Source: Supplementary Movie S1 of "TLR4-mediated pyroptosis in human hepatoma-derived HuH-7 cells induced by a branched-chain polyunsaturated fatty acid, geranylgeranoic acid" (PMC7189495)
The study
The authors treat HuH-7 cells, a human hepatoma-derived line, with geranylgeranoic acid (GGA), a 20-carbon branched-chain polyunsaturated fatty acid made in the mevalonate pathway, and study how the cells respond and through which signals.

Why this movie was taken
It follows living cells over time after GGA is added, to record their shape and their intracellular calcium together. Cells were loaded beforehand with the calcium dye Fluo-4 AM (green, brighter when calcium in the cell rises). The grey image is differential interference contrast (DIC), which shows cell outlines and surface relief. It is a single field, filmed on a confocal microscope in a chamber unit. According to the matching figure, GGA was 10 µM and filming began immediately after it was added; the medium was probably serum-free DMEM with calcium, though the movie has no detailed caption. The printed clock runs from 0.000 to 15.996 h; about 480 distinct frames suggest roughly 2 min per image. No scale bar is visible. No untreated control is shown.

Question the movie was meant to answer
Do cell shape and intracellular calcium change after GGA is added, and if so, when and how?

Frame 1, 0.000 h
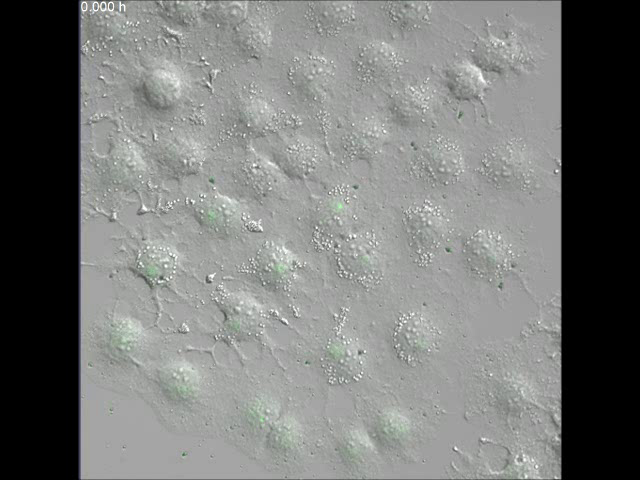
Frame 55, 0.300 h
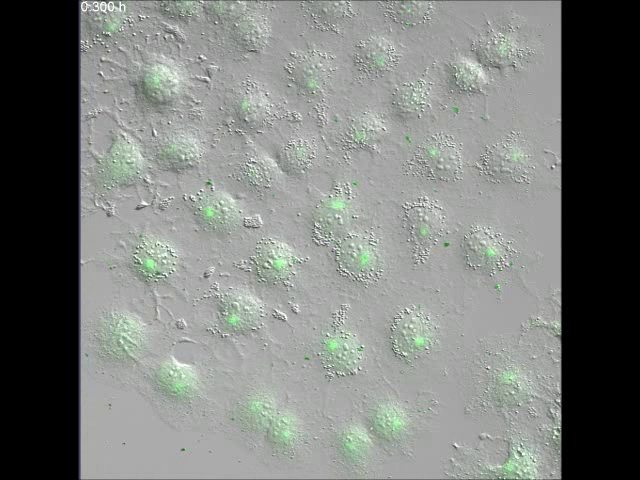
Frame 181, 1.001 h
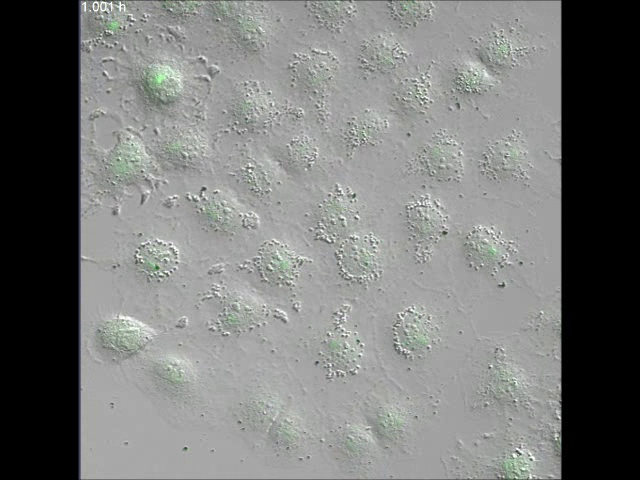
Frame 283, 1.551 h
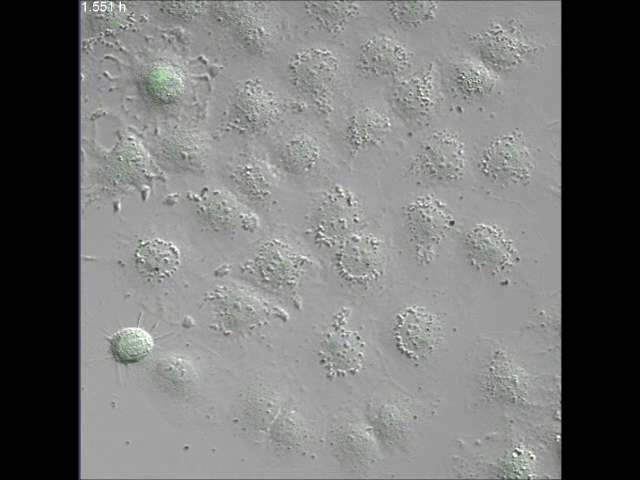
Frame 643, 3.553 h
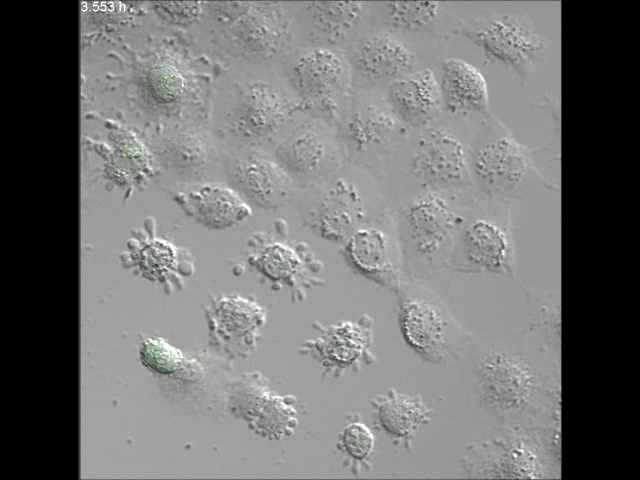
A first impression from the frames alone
Perinuclear granules seem to coarsen and change contrast before any sheet-wide retraction. Seen: at 0.300-0.434 h the granules are fine, numerous and often chained. By about 0.9-1.5 h they look like fewer, larger beads, and by 2.3-2.7 h many are isolated spots with dark centres scattered over the cell. Most of these cells are still flat and attached. Established: cells can store added fatty acids in lipid droplets, and ER or endosomal stress can produce vacuoles. Inference: droplet growth or fusion, or vacuole formation, may be the earliest widespread shape-related response. Focus drift can also reverse DIC contrast, so this is not secure. The notes do not follow it.

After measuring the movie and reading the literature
Granule coarsening not separable from focus drift
The grains around the nuclei of GGA-treated liver-cancer cells look coarser and often darker by 2.7 hours, but all ten specks checked on bare glass blur over the same time, so slow focus drift probably explains most of it, though modest real growth cannot be ruled out.

The tests that would decide this cannot be run: there is no z-stack, vehicle time-lapse, droplet marker or second movie. Two measurements also failed their own controls. What follows is one field, with twelve cells picked for visible granules.

The first reader saw fine perinuclear grains become fewer, larger, dark-centred beads before the HuH-7 cells retracted, and suspected droplet growth or vacuoles, while warning about focus.

The change in appearance is real. All twelve cells lose fine texture by 1.4 h and more by 2.7 h. By eye, bright dots at 0.25 h become crisp relief, then broader spots, many with dark centres. The darkening is partial: of 244 tracked points, 133 are negative at 2.5 h and 71 remain clearly bright. "Fewer and larger" is not established. Spot counts drop from 862 to 687, but drop as far in the blurred first minutes, and did not register artificially enlarged granules.

The microscope drifts. The image blurs soon after the start, is refocused at about 0.25-0.3 h, and then softens while the field creeps sideways. During refocusing granules pass from bright to relief within minutes, so their polarity follows focus. Dark marks on bare glass, where no cell can respond, soften over the same window: six of ten by 0.9 h, eight by 1.4 h, ten by 1.8 and 2.7 h. Their median loss equals that of the cells at 2.7 h (0.51 and 0.51; quotient 1.00, interval 0.78-1.16).

Three results count against a complete focus explanation. A finer-band version finds more loss in all twelve cells than in the typical mark at 2.7 h, although a similar gap appears during the early focus excursion, showing that marks under-read cell blur. Reversal hardly depends on distance from the nucleus, a rough stand-in for height. One dense cluster in cell C looks rearranged by 0.7-1.2 h. Tracking cannot settle it: random points in cells survive as well as granules do. Enlargement up to roughly 25% is not excluded.

Figure 7, which shows this experiment, skips this window in its enlarged panels, and neither Figure 8, the supplement text nor the passages read mention granules. The nearest paper opened reports fewer, larger droplets in fat-loaded HuH7 cultures at 48-72 h.

I file it as mainly a focus artefact, about 75% likely. That the grains are droplets, and that GGA acts on them, is untested.

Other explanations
1. Lipid-droplet growth, clustering or fusion adding materially to drift, about 18%. For: a dense cluster in 1 cell (C) appears to become fewer, larger beads by 0.7-1.2 h (by eye); extra fine-band loss at f486 in 12 of 12 cells. Against: no excess loss in the original or wide band at f246-f486; averaged amplitude of 41 isolated tracked points falls from 57 to 25 (subject to the tracker caveat); only 2 convergences, at f491 and f531 in shrinking cells (the tracker is biased against merging, so weak). Growth up to roughly 25% in diameter is not excluded (inference from a check and the intervals).
2. New vacuoles, swollen ER or autophagic vacuoles, about 3%. For: accumulation of early autophagic vacuoles after GGA is cited in PMC4506074. Against: in close-ups dark spots sit where granules already lay; darkness in DIC is not specific.
3. Cell thickening or contraction moving granules out of focus, about 15% as a contributor, overlapping with drift. Against it as sole cause: bare-glass marks blur too.
4. Compression smoothing, a contributor at most: blocks are visible near early marks; not separately tested.

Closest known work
Nearest opened: PMC6295111 (passages), fat-loaded HuH7 cells whose droplets grow and decline in number at 48-72 h, with fusion sped by propranolol. Same cell line and same appearance; differs in lipid (0.5 mM palmitate/oleate), dose and speed. What would be new is such a change within 1-3 h of GGA, and that is not shown here, so nothing established is left as new.
PMC3009727 (passages opened): droplet fusion rare at rest, rapid with chemical fusogens; other cells, strict criteria not met here.
PMC7189495 (source; passages, Figures 7 and 8, supplement text opened): same movie, granules not described.
PMC4506074 (passages): GGA in HuH-7, autophagic vacuoles cited; no live granule coarsening found.
PMC8626837 (keyword search only): no lipid-droplet or triglyceride match.
PMC11119665 (passages): GGA review; contraction and bleb timeline, no granule change found.
PMC5118789, PMC13624778 (not opened; search results): label-free 3D droplet imaging that would avoid this focus ambiguity.

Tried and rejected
Spot counting: failed its positive control (1.26x enlargement gave 881 v 862). Granule tracking as proof of identity: failed its negative control (random in-cell points kept 43/60, bare glass 22/60, v granules 244/360), so spacing, convergence and amplitude results are weak; 2 of 4 convergence hits were duplicate tracks. Claim of no excess coarsening and a 15% bound: withdrawn, because intervals are wide and the finer band gives extra cell loss. Claim that granules and marks track focus identically: withdrawn; they differ at f1 (0.74 v 1.14), f11-36 (0.33-0.36 v 0.46-0.52) and f46 (0.86 v 1.48). Debris second-moment width and peak-to-trough separation: too noisy. Height ordering of reversal: weak. A later frame at the f56 focus with flat cells: not found.

